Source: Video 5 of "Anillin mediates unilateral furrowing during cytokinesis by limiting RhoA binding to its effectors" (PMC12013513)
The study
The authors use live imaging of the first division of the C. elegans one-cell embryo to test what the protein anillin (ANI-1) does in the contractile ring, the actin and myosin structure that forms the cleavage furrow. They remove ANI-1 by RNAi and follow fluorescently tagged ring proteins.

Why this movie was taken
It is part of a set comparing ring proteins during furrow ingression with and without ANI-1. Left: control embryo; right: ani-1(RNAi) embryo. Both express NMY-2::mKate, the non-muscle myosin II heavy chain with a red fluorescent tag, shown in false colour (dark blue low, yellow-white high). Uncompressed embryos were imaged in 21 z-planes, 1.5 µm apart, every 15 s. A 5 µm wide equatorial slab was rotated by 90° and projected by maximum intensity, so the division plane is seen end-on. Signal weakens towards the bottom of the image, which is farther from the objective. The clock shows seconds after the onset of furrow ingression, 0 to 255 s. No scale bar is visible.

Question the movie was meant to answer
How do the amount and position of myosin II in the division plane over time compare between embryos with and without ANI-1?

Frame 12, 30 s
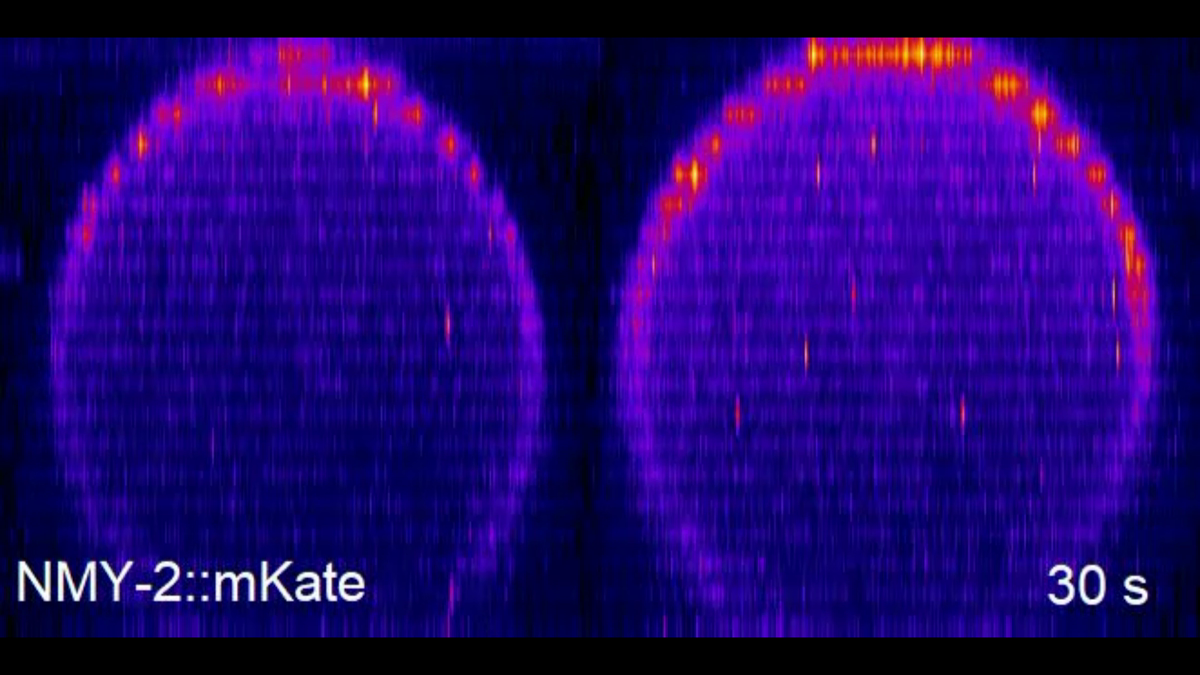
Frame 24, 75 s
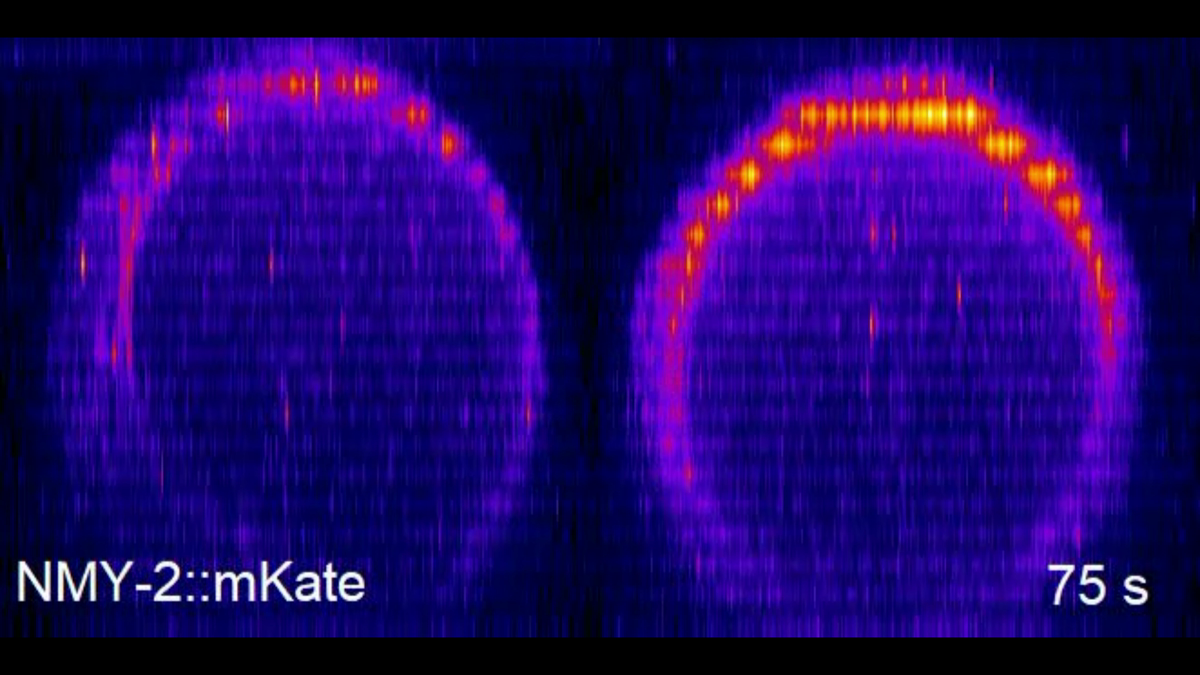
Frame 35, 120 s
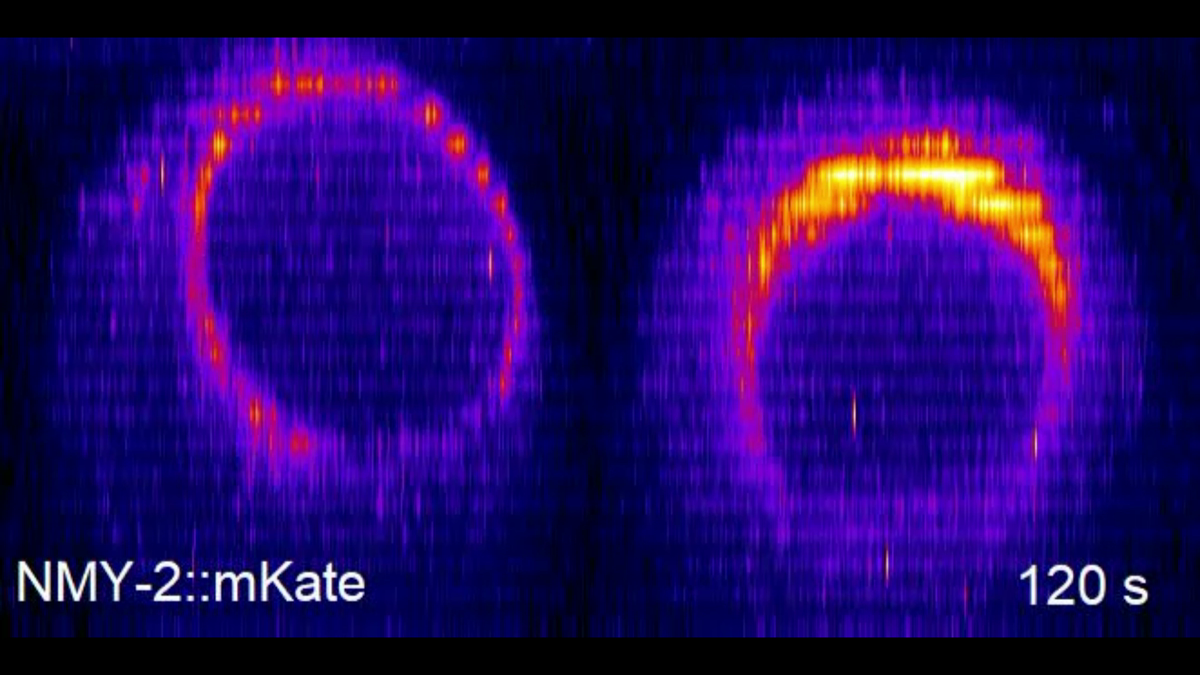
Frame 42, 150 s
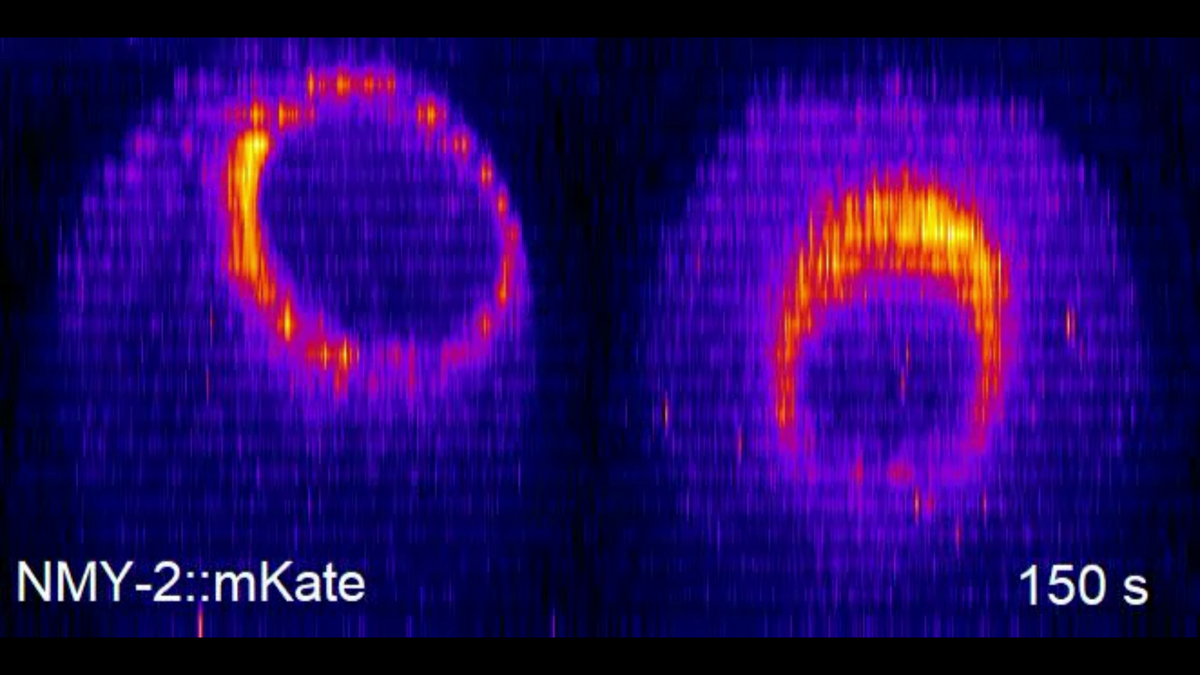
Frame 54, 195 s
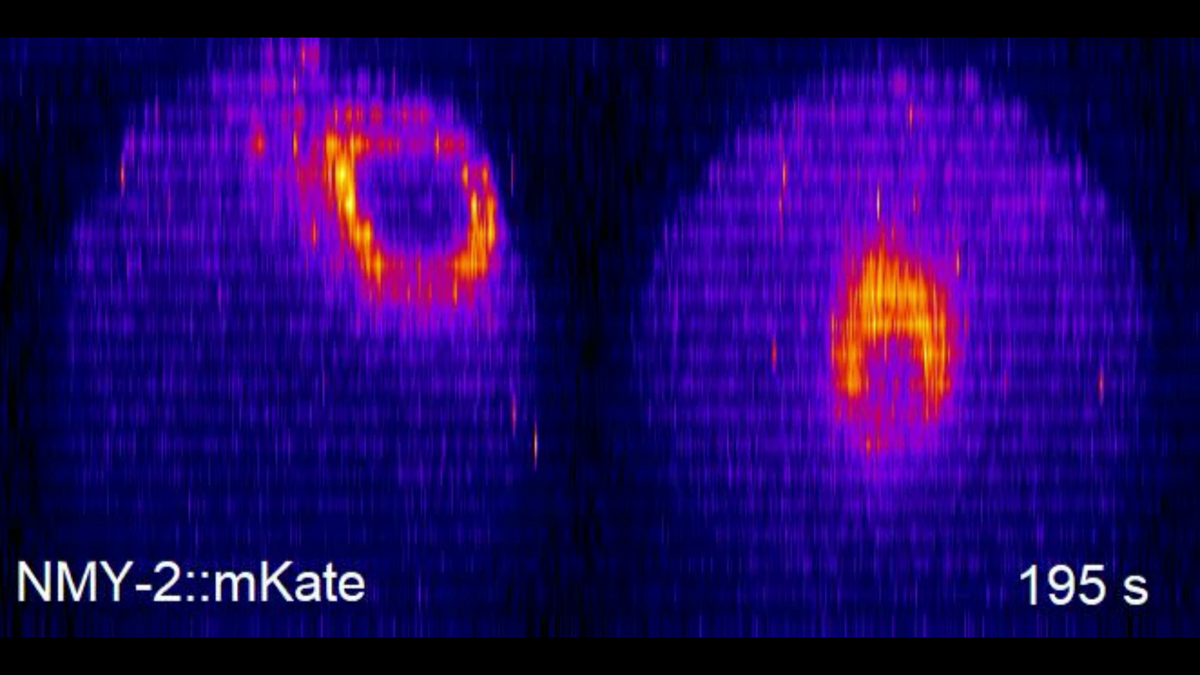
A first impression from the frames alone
At matched ring size, myosin density crosses over: excess without ANI-1 in large rings, deficit in small rings. Seen: with openings of similar width (ani-1 about 135 s, control about 150 s), the ani-1(RNAi) near-side arc is thicker and brighter. At medium size (about 180 and 195 s) the rings look similar. At small size (about 210 and 225 s, then the final foci) the control is brighter. A simple clock offset or a constant expression difference would not reverse the sign. Inference: ANI-1 may have two separable effects, restraining early loading and supporting late retention or compaction. An alternative is that an overloaded ring exhausts its supply or disassembles sooner without any direct retention role for ANI-1. Depth works against the ani-1 ring at the end.

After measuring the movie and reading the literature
Late myosin deficit without anillin is not established
In the one pair of worm embryos shown, the ring lacking anillin starts with about twice the normal myosin and the excess shrinks as the ring closes, but the apparent late shortage depends on how one corrects for that ring closing deeper in the embryo and for its brighter cytoplasm.

The claim needs depth-independent myosin signal in many embryos and turnover late in closure. Neither can be had here: the movie holds one control and one anillin-depleted embryo. One test also went against my reading: relative to cytoplasm at the same depth, the depleted ring does fall below control when small (1.01 at a perimeter of 320 px, 0.73 at 260, 0.63 at 200).

Anillin restrains myosin loading; the source reports about twice the normal ring NMY-2 at half closure. The first reader saw that excess turn into a deficit in small rings. Raw pixels agree: 2.70 times control at 1300 px, 1.04 at 320, 0.67 at 200.

But the rings close in different places. The control ends off-centre towards the objective, the depleted ring near the middle, 129-171 px deeper. Fig. 8 confirms that eccentric closure is lost without anillin. With attenuation lengths measured in this movie (195-424 px), the total at 260 px is 1.02-1.47 times control and at 200 px 0.89-1.24. Where both small rings share a depth, depleted signal is 1.12 times control, although different sides of the ring are compared. So an absolute deficit is not shown, and depth explains most of the apparent one.

The opposite conclusion is not excluded. The depleted embryo's cytoplasm is 1.40 times brighter. If that is expression, a relative deficit returns. Brightest pixels at 200 px also stay below control except at the strongest correction, and interior-background subtraction gives 0.71 at 260 px.

Narrowing of the excess is seen under every correction except the strongest, where it rises before falling. At 350 px the depleted ring keeps 27% of its peak, control 44%. Its cause is untested: faster loss, less delivery, bleaching or anillin-dependent retention.

Video 8 gives one related comparison and no reversal: N-term+Link holds 238 against 120 for the full-length rescue in small rings. From similar sizes the four variants keep 30-42%, without order by the myosin-binding N-terminus, which does not favour a simple retention role; each is one embryo. 

Fig. 5A shows matched stages without plotting them. Hsu et al. plotted total ring myosin over time with anillin knockdown; Khaliullin et al. set out depth-corrected myosin per unit length and the retention model.

Verdict: early excess real and published; narrowing probable in this pair; late reversal not established and most likely largely optical; two anillin roles cannot be judged from this movie.

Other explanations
1. ANI-1 itself supports late myosin retention or compaction (about 0.15). For: larger fractional loss (27% v 44% left); cytoplasm-normalised crossover; duller final focus at 255 s (141 v 221, level at 240 s, 198 v 208). Against: absolute totals at closure are equal at 350 px; focus width in x is similar (84 v 81 px at 240 s, 86 v 78 px at 255 s); in Video 8 retention from similar starting radii does not follow the myosin-binding N-terminus: WT keeps 41%, C-term 42%, Link+C-term 30%, N-term+Link 38% (one embryo each, circles placed by hand, slightly different radii).

2. Overloaded ring gains less or loses sooner with no retention role (about 0.35, compatible with the best explanation). For: convergence from a higher peak; corrected half-embryo signal falls 44.2 to 32.5 between 150 and 255 s in ani-1, 29.2 to 23.2 in control. Against: loss, reduced delivery and bleaching were not separated.

3. Higher tag expression or optical brightness in the ani-1 embryo, inflating the early excess and masking a late deficit. Cytoplasm is 1.40-fold brighter (30.8 v 22.0). Whether cytoplasm is a fair divisor is unknown.

4. Background and tracing: interior background rises from 32 to 66 in ani-1 and lowers its late values; trace floor is 113 px in control, 190 in ani-1. Contributory.

5. Clock offset: less than 0.05; both rings are about 260 px near 225 s.

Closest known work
PMC10709429 (Hsu 2023; opened; figure image not viewable) is nearest: total ring myosin over time with anillin knockdown, exceptionally high midway. Same: excess and time course. Differs: no matched-size late comparison in the passages read.
PMC6063732 (Khaliullin 2018; opened): depth-corrected myosin per unit length in normal rings; retention v constriction-coupled disassembly models. Differs: no such anillin-depletion comparison in the passages read.
PMC7575755 (Drosophila hypothesis article; opened): anillin N-terminal cortical retention against C-terminal/septin removal. Differs: flies, and concerns anillin/membrane rather than worm myosin amount.
PMC12013513 (source; opened).
Left as new: only a size-matched narrowing in one pair of embryos, with an unresolved late sign.

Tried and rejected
Interior-background ratio gave a crossover near 300 px even after 350 px correction; not preferred because interior signal rises with blur and septum, but reported. Per-perimeter density of the final focus: trace floors differ. Half-maximum focus area unstable between frames. Formin radii in Video 6 failed to track (2, 17, 54 px in successive rings), so Video 6 is by eye only: ani-1 stays brighter to closure. Threshold sums in Video 8 made WT and N-term+Link about equal at the end (18.4 at 270 s v 18.2 at 240 s); the threshold catches septum signal, so circle-based totals are preferred, but this also fits convergence. Video 7 (RHO-1) does not test myosin.

